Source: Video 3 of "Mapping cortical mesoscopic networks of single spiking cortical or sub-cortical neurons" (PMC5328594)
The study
The authors image calcium over the dorsal cortex of both hemispheres in GCaMP transgenic mice while recording spikes of single cortical or sub-cortical neurons with electrodes, then average the images around each neuron's spikes during spontaneous activity.

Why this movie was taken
It is one of several examples from different neurons. The spikes come from one right-hemisphere thalamic neuron (printed label: Unit 2, 1213 spikes), so this is a spike-triggered average, not a single event. Left: cortical map, with colour giving GCaMP fluorescence change (ΔF/F0, baseline the 3 s before the spike); no colour bar is shown. The black central strip and surround are masked. Green circle: region of interest in the left hemisphere; red circle: a comparison area. Right: ΔF/F (%) for the two circles in matching colours, from -3 to 3 s, spike at 0. The printed clock runs from -3.00 to 2.97 s, about 0.03 s per frame. No scale bar. The label "iso1" may mean isoflurane anaesthesia; the GCaMP variant is not stated.

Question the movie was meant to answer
How, where and when does cortical calcium change, if at all, around the spikes of this thalamic neuron?

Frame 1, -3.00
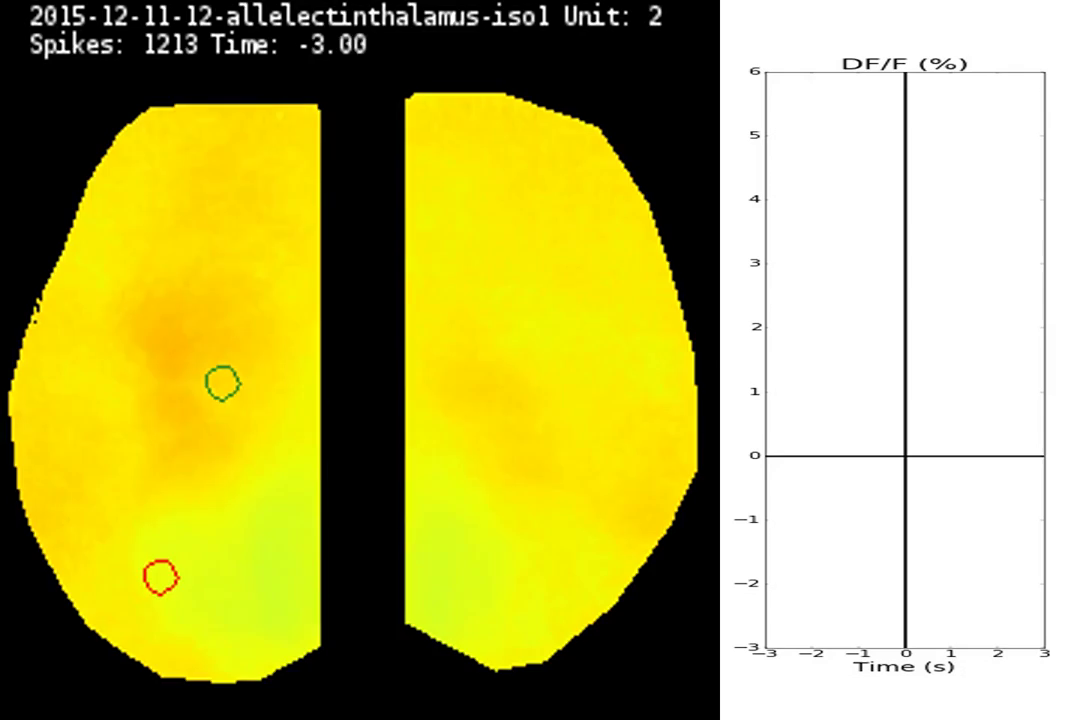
The system is the thalamocortical loop. Thalamic relay neurons send glutamatergic axons mainly to the cortex on their own side, cortical layer 6 (and layer 5) neurons project back, the reticular nucleus inhibits the relay cells, and callosal axons couple the two hemispheres. When cortical neurons depolarise and fire, calcium enters them and GCaMP brightens. Each point on this map therefore pools the cell bodies, dendrites and axons of many neurons, delayed and smoothed by the indicator's kinetics.

The experiment asks what cortical activity reliably accompanies one right thalamic neuron's spikes. Averaging around 1213 spikes keeps calcium changes locked to them and cancels unrelated activity. It shows association, not causation: the neuron may drive cortex, be driven by it, or share a rhythm with it. If "iso1" means isoflurane, slow up and down states could dominate.

Three seconds before the spike, the cortex shows no strong focal activation. A weak pattern is roughly mirrored across the hemispheres: central territory, probably somatosensory, differs slightly from posteromedial territory, probably retrosplenial and medial visual, and is likely a little higher. This may be residual spontaneous bilateral activity or slow drift, since this frame belongs to its own baseline. Neither region's trace has begun, so the size of these differences is unknown.

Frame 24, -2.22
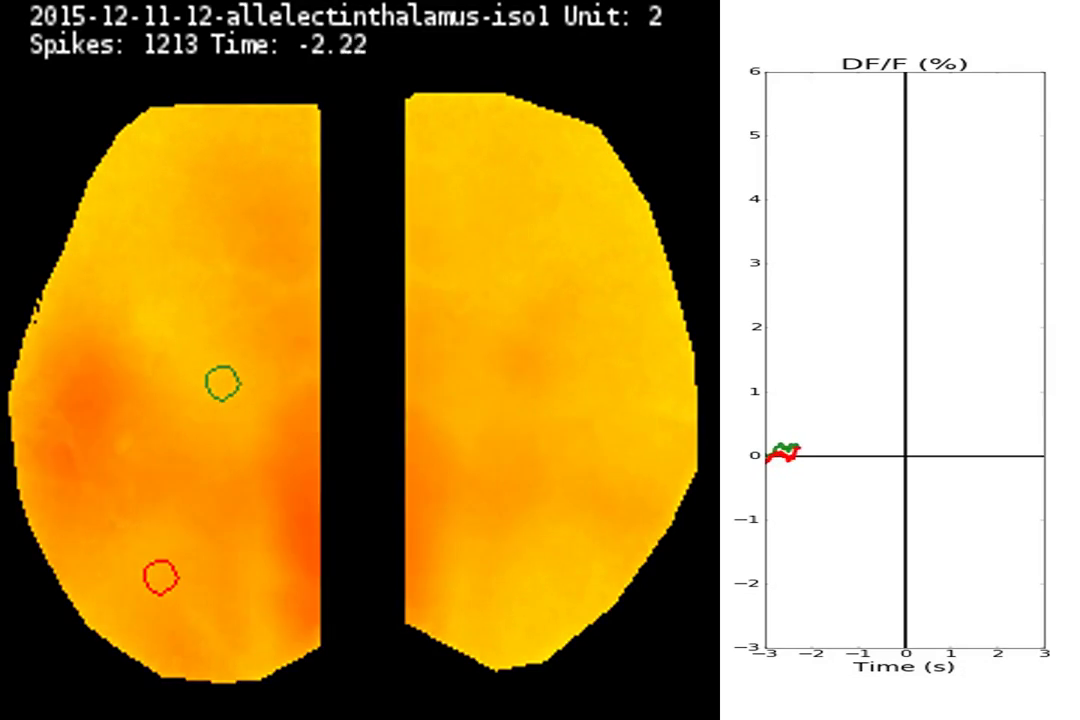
The cortex drifts slightly upward in calcium more than two seconds before the spike, with no strong event. Retrosplenial territory beside the midline, among the lowest areas at the start, becomes one of the highest in both hemispheres, more strongly on the left. Left lateral cortex, probably lateral somatosensory, also rises late in the interval. Posterior, probably visual, cortex lags, dipping again around -2.5 s before recovering.

These changes are small: the left region of interest stays near 0.1 to 0.2%, while the comparison area goes from about -0.1% through zero to roughly 0.1%.

The bilateral retrosplenial rise would fit activity shared through callosal or common inputs, and the changing regional pattern suggests residual spontaneous fluctuations that averaging did not fully cancel. A slow rhythm that also paces the thalamic neuron remains possible, but nothing yet links these changes to its spike.

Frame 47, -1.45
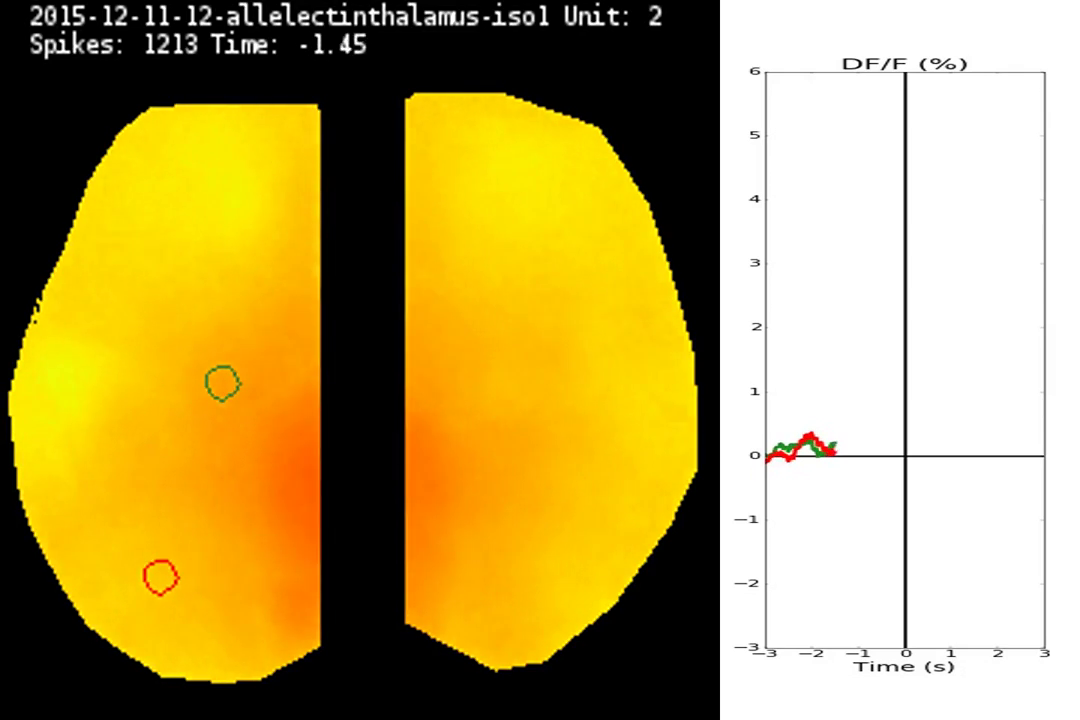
The cortex passes through a small, broad rise in calcium and falls back, while retrosplenial cortex beside the midline stays relatively high on both sides. Near -2.1 s the rise includes left lateral, probably somatosensory, cortex and posterior territory in both hemispheres. It then fades unevenly: the left region of interest drops first, to about zero, while the posterior comparison area peaks near 0.3% around -2 s and declines later. Left lateral cortex swings furthest, from among the highest areas to among the lowest. By -1.45 s calcium is rising again from the midline into neighbouring cortex on both sides, lifting the region of interest to about 0.2%.

Probably neurons briefly fired more and then quietened, with GCaMP smoothing the change. Retrosplenial persistence suggests a more lasting bilateral component, perhaps held by callosal or shared thalamic input. Because the other regions reverse within a second at tenths of a percent, residual spontaneous activity remains the simplest reading; no build-up toward the thalamic spike is established.

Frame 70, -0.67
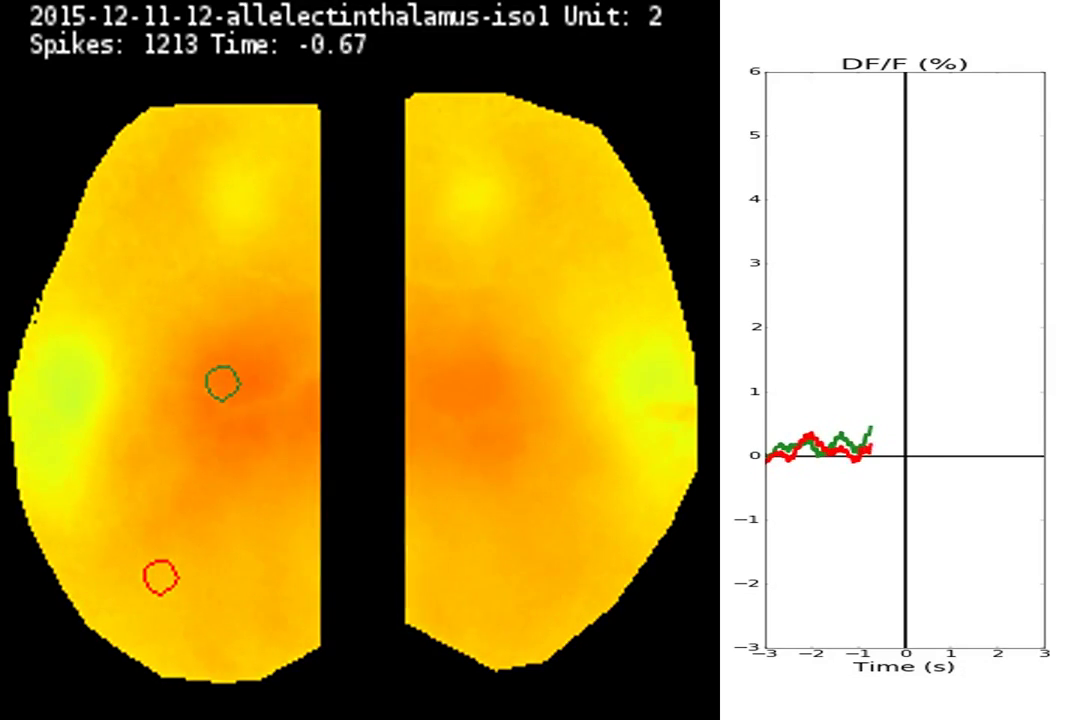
The cortex dips broadly in calcium about a second before the spike, then recovers in a more selective pattern: central, probably limb or trunk somatosensory, cortex rises in both hemispheres while lateral, probably also somatosensory, cortex stays low. Retrosplenial cortex loses its lead by -1.18 s, so the lasting component suggested earlier was only a transient. Around -1 s frontal and lateral territory is lowest, and the comparison area slips just below zero. From about -0.9 s central cortex climbs quickly, carrying the region of interest to roughly 0.45%, its highest value yet, against about 0.15% in the comparison area.

Near-mirror timing suggests that callosal axons or a shared drive recruit both sides together. The region of interest also peaked near -2.1 and -1.35 s, so the new rise could be another cycle of a slow rhythm that paces both cortex and thalamus, more tightly aligned as the spike approaches. That is a guess: the rise is barely above earlier fluctuations, though it is now the best candidate for a pre-spike build-up.

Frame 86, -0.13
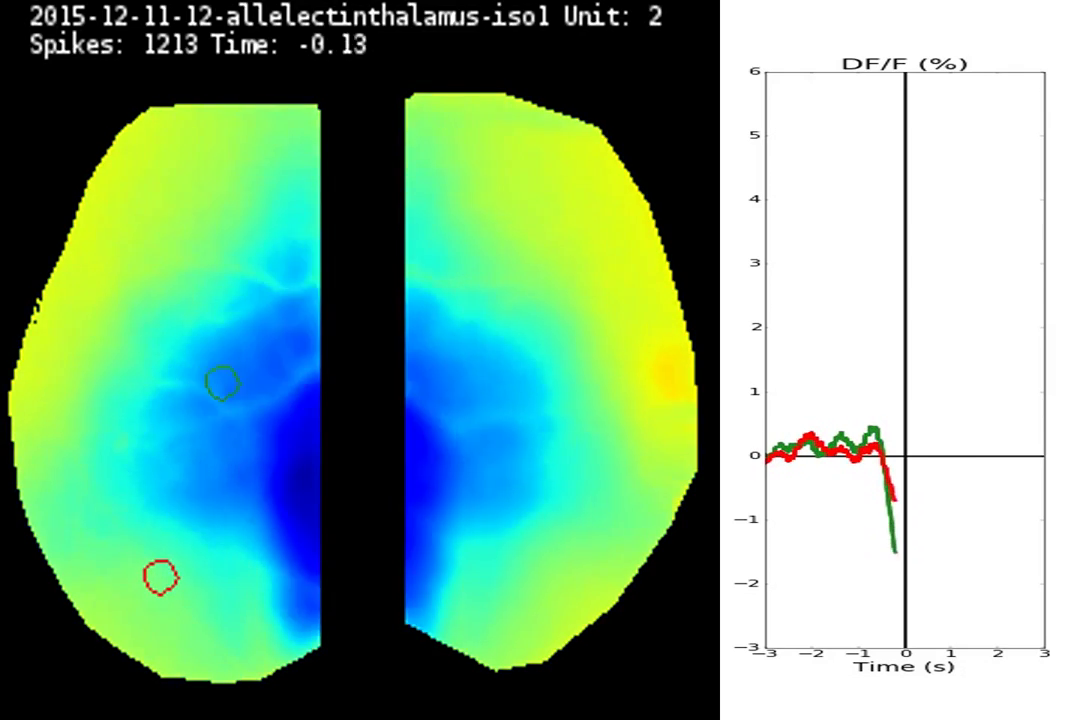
Cortical activity collapses on both sides just before the thalamic spike. The brief central rise spreads to retrosplenial cortex by about -0.57 s, then reverses. Calcium falls steeply from about -0.5 s, taking the region of interest from roughly 0.4% to -1.5% and the comparison area to about -0.7%. Left central and left lateral cortex dip first, about 0.03 s ahead of the right, but retrosplenial cortex overtakes by about -0.34 s and becomes the deepest trough. The left side ends deeper in every one of these territories. Frontal and lateral cortex falls much less, and a far lateral patch on the right hardly dips at all.

This far exceeds the earlier fluctuations, so the suggested pre-spike build-up does not hold: the spike is preceded by a drop. Probably many neurons stop firing together, as in a down state, and calcium is cleared as GCaMP dims; indicator decay means the silence may begin before the visible fall. Withdrawn cortical drive could hyperpolarise relay cells and prime T-type calcium channels for a rebound burst, but that is a guess. Blood-volume absorption could add to the dip.

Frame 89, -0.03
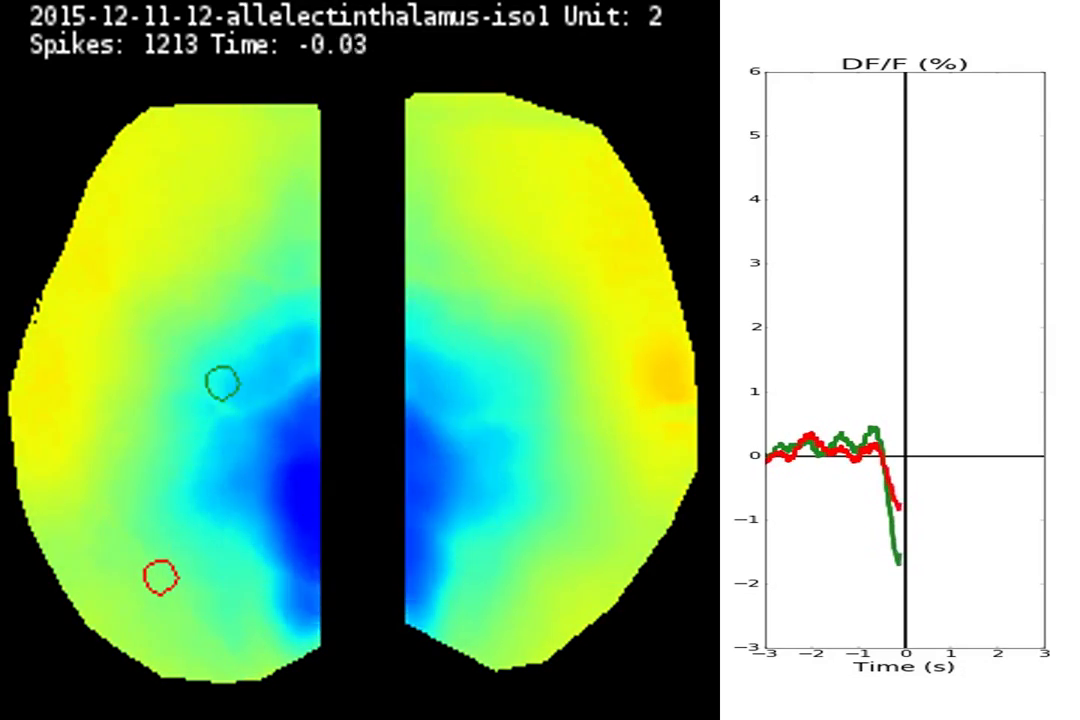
The cortex reaches its trough and starts to recover just before the spike of the thalamic neuron. Left lateral cortex stops falling by about -0.20 s, while central and retrosplenial cortex sinks slightly further until about -0.10 s; then nearly every territory on both sides turns by -0.07 s and is clearly rising by -0.03 s. The region of interest bottoms near -1.7% and turns up, while the comparison area only levels off near -0.8%. Left lateral, central and retrosplenial cortex regain similar amounts, about 0.4 to 0.5%, so lateral cortex, whose dip was shallow, is already near baseline while retrosplenial cortex stays the deepest.

Probably many cortical neurons are leaving a shared down state almost together, with at most a slight lateral lead. Because GCaMP lags firing, some had likely resumed before the visible turn, so cortical input could help trigger the thalamic spike. The reverse is also possible: if this neuron fires in bursts, its earlier spikes would place thalamic drive before time zero in the average. The order alone cannot separate these.

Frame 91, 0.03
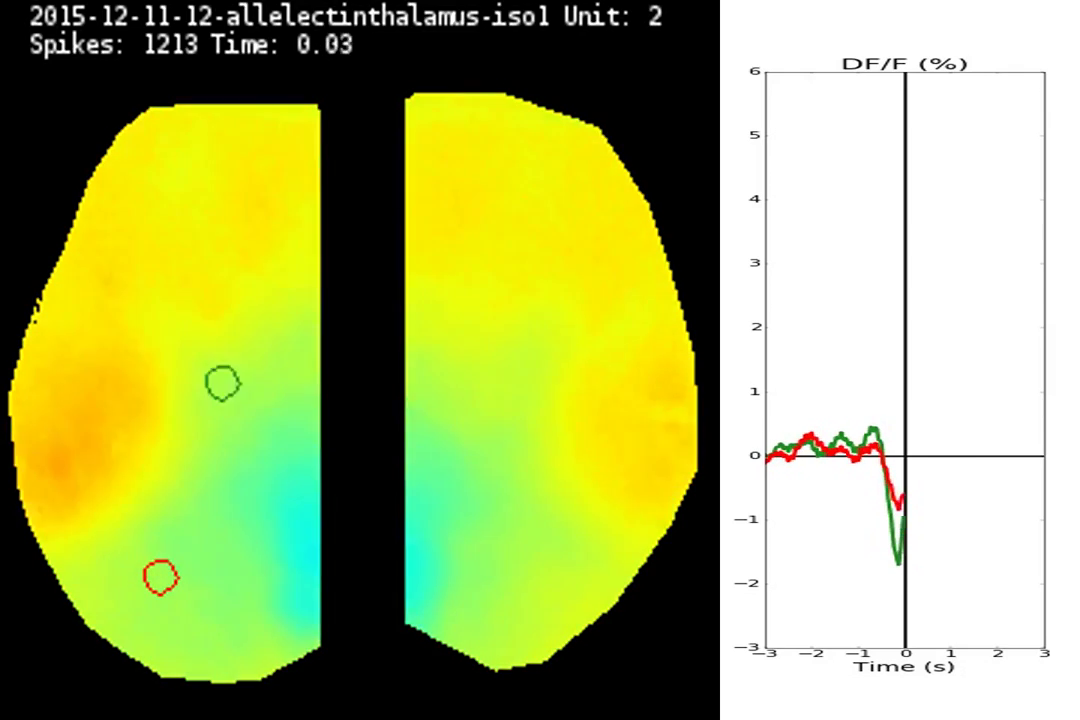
The cortex swings out of the trough on both sides as the thalamic neuron fires, and the recovery accelerates just after time zero. Retrosplenial cortex regains much of its lost calcium but is still lowest, while frontal cortex rises and lateral, probably somatosensory, cortex becomes highest. The region of interest climbs from about -1.7% to -0.95% and the comparison area from -0.8% to -0.6%; the trace trails the map slightly, where the region of interest has already caught up.

Many neurons are probably entering an up state together, their firing bringing calcium in faster than it is cleared. Because the rise began before time zero, the reference spike cannot have started it. Left lateral cortex has now risen above the right lateral patch, which was highest before only because it barely dipped. A leading active area opposite the recorded side argues against a simple same-side drive from this right thalamic neuron. Its spike more likely marks a bilateral transition involving many thalamic and cortical neurons, to which it may contribute.

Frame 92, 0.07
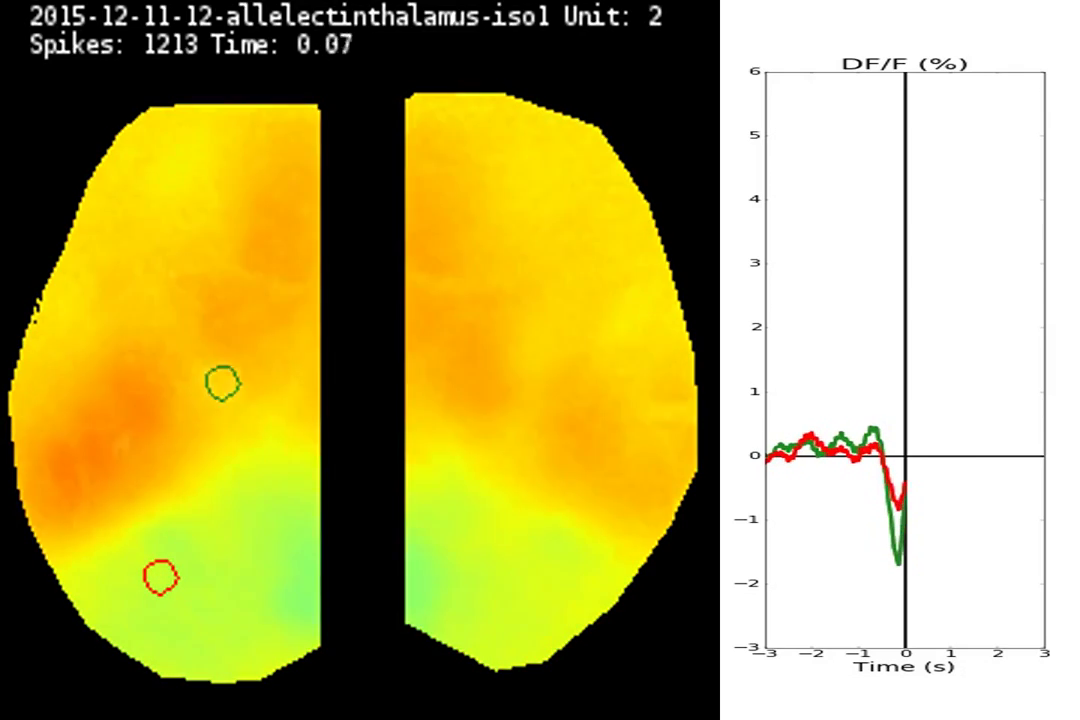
The cortex moves further into a shared active state in the 0.03 s after the previous frame, now with a sharp regional split. Central cortex, probably limb and trunk sensorimotor, and medial frontal cortex, probably secondary motor or cingulate, gain calcium almost in mirror image and join the lateral foci that led. The left lateral focus stays strongest and extends toward the midline. Posterior, probably visual, cortex rises less, and retrosplenial cortex, though recovering, is still lowest. The region of interest has overtaken the comparison area on the map; the comparison trace has reached only about -0.4%.

The medial frontal rise forms its own patches, so recruitment probably uses long-range corticocortical, callosal and shared thalamic connections as well as local spread. Calcium entering after the reference spike could now contribute, but GCaMP lag means that much of this signal may reflect earlier firing. The bilateral pattern still favours a network-wide transition over the output of one right thalamic neuron.

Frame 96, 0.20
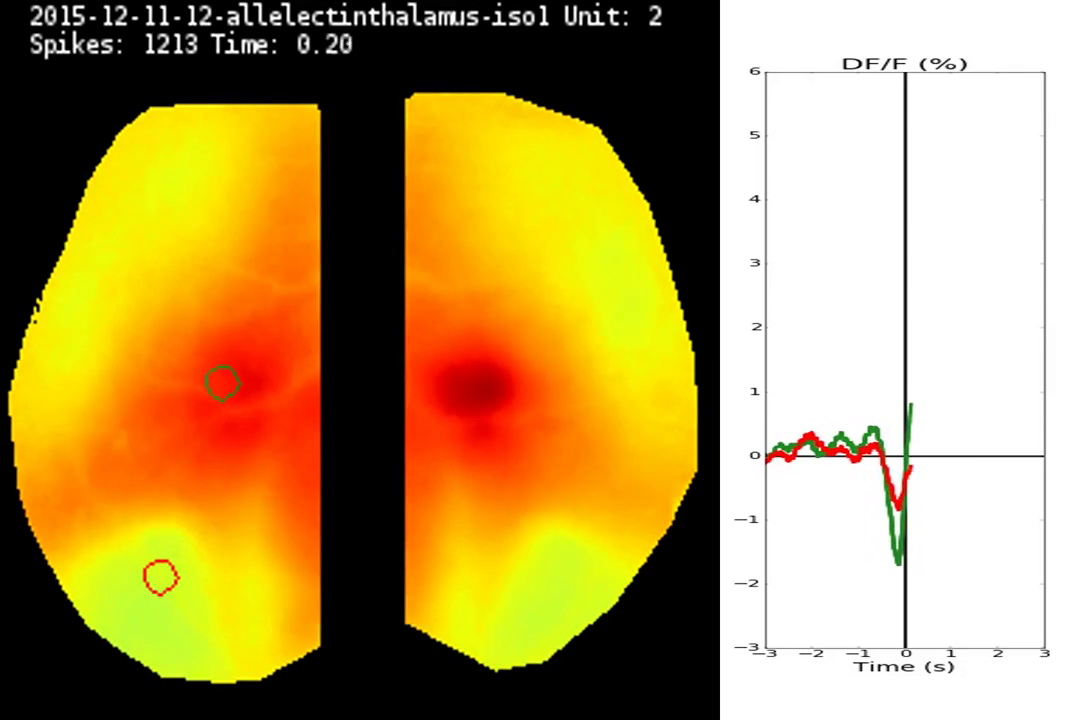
The cortex's broad recovery now resolves into focal peaks in central, probably limb or trunk somatosensory, cortex on both sides. The right focus stands out from its surroundings by 0.10 s, while its left counterpart, more diffuse, emerges from its surroundings later. Central calcium nevertheless rises at the same rate and at the same moments in both hemispheres; the right started from a slightly shallower dip and keeps its lead of roughly 0.2%. Retrosplenial cortex swings from lowest to strongly active, especially anteriorly, while the left lateral focus fades, far lateral and frontolateral cortex slips back and lateral visual cortex stays lowest. The region of interest crosses baseline to about 0.8%, whereas the comparison area only reaches about -0.15%.

Relay cells firing together, perhaps in bursts, probably excite central cortex, and local recurrent excitation sharpens the foci. The more compact right focus allows a same-side contribution on top of the bilateral transition. But equal, simultaneous rises do not show the right driving the left: a shared input or both thalami becoming active together would fit as well. GCaMP lag fits this delay, but the average cannot prove that this neuron drives the focus.

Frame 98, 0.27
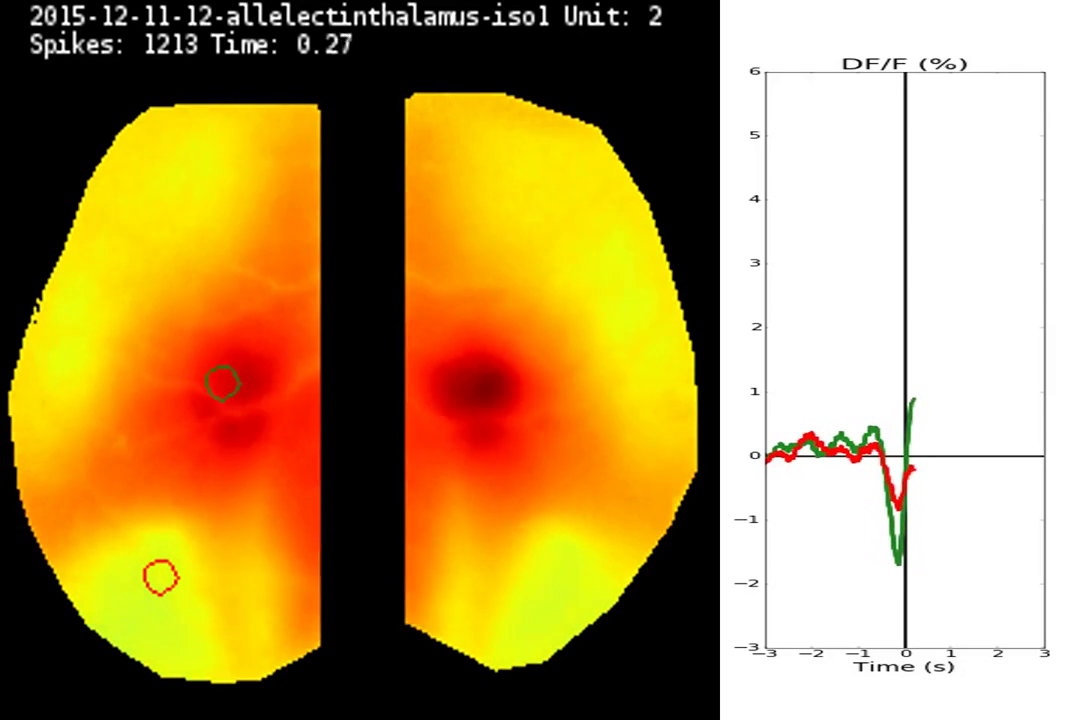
Central cortex, probably limb or trunk somatosensory, gains a last 0.1% or so on both sides and reaches its highest level. The right focus stays strongest, but the left gains just as much, and each focus has a smaller partner just behind it. A vessel may sharpen the gap on the left, but the mirrored pair suggests neighbouring body or parietal territories recruited together. Surrounding cortex changes little: lateral and visual areas recover slightly, and retrosplenial cortex rises by less than 0.1%. The region of interest, at the edge of the left focus, slows near 0.9%, while the comparison area levels off near -0.2%.

Firing is probably being sustained locally by recurrent excitation, with GCaMP still integrating earlier spikes. The matched growth of the two sides fits parallel thalamic drive or a shared up state; callosal axons could help keep them together. The jump in the last step belongs partly to a field-wide flicker at about 9 Hz, perhaps the pulse, so it marks no separate burst of activity.

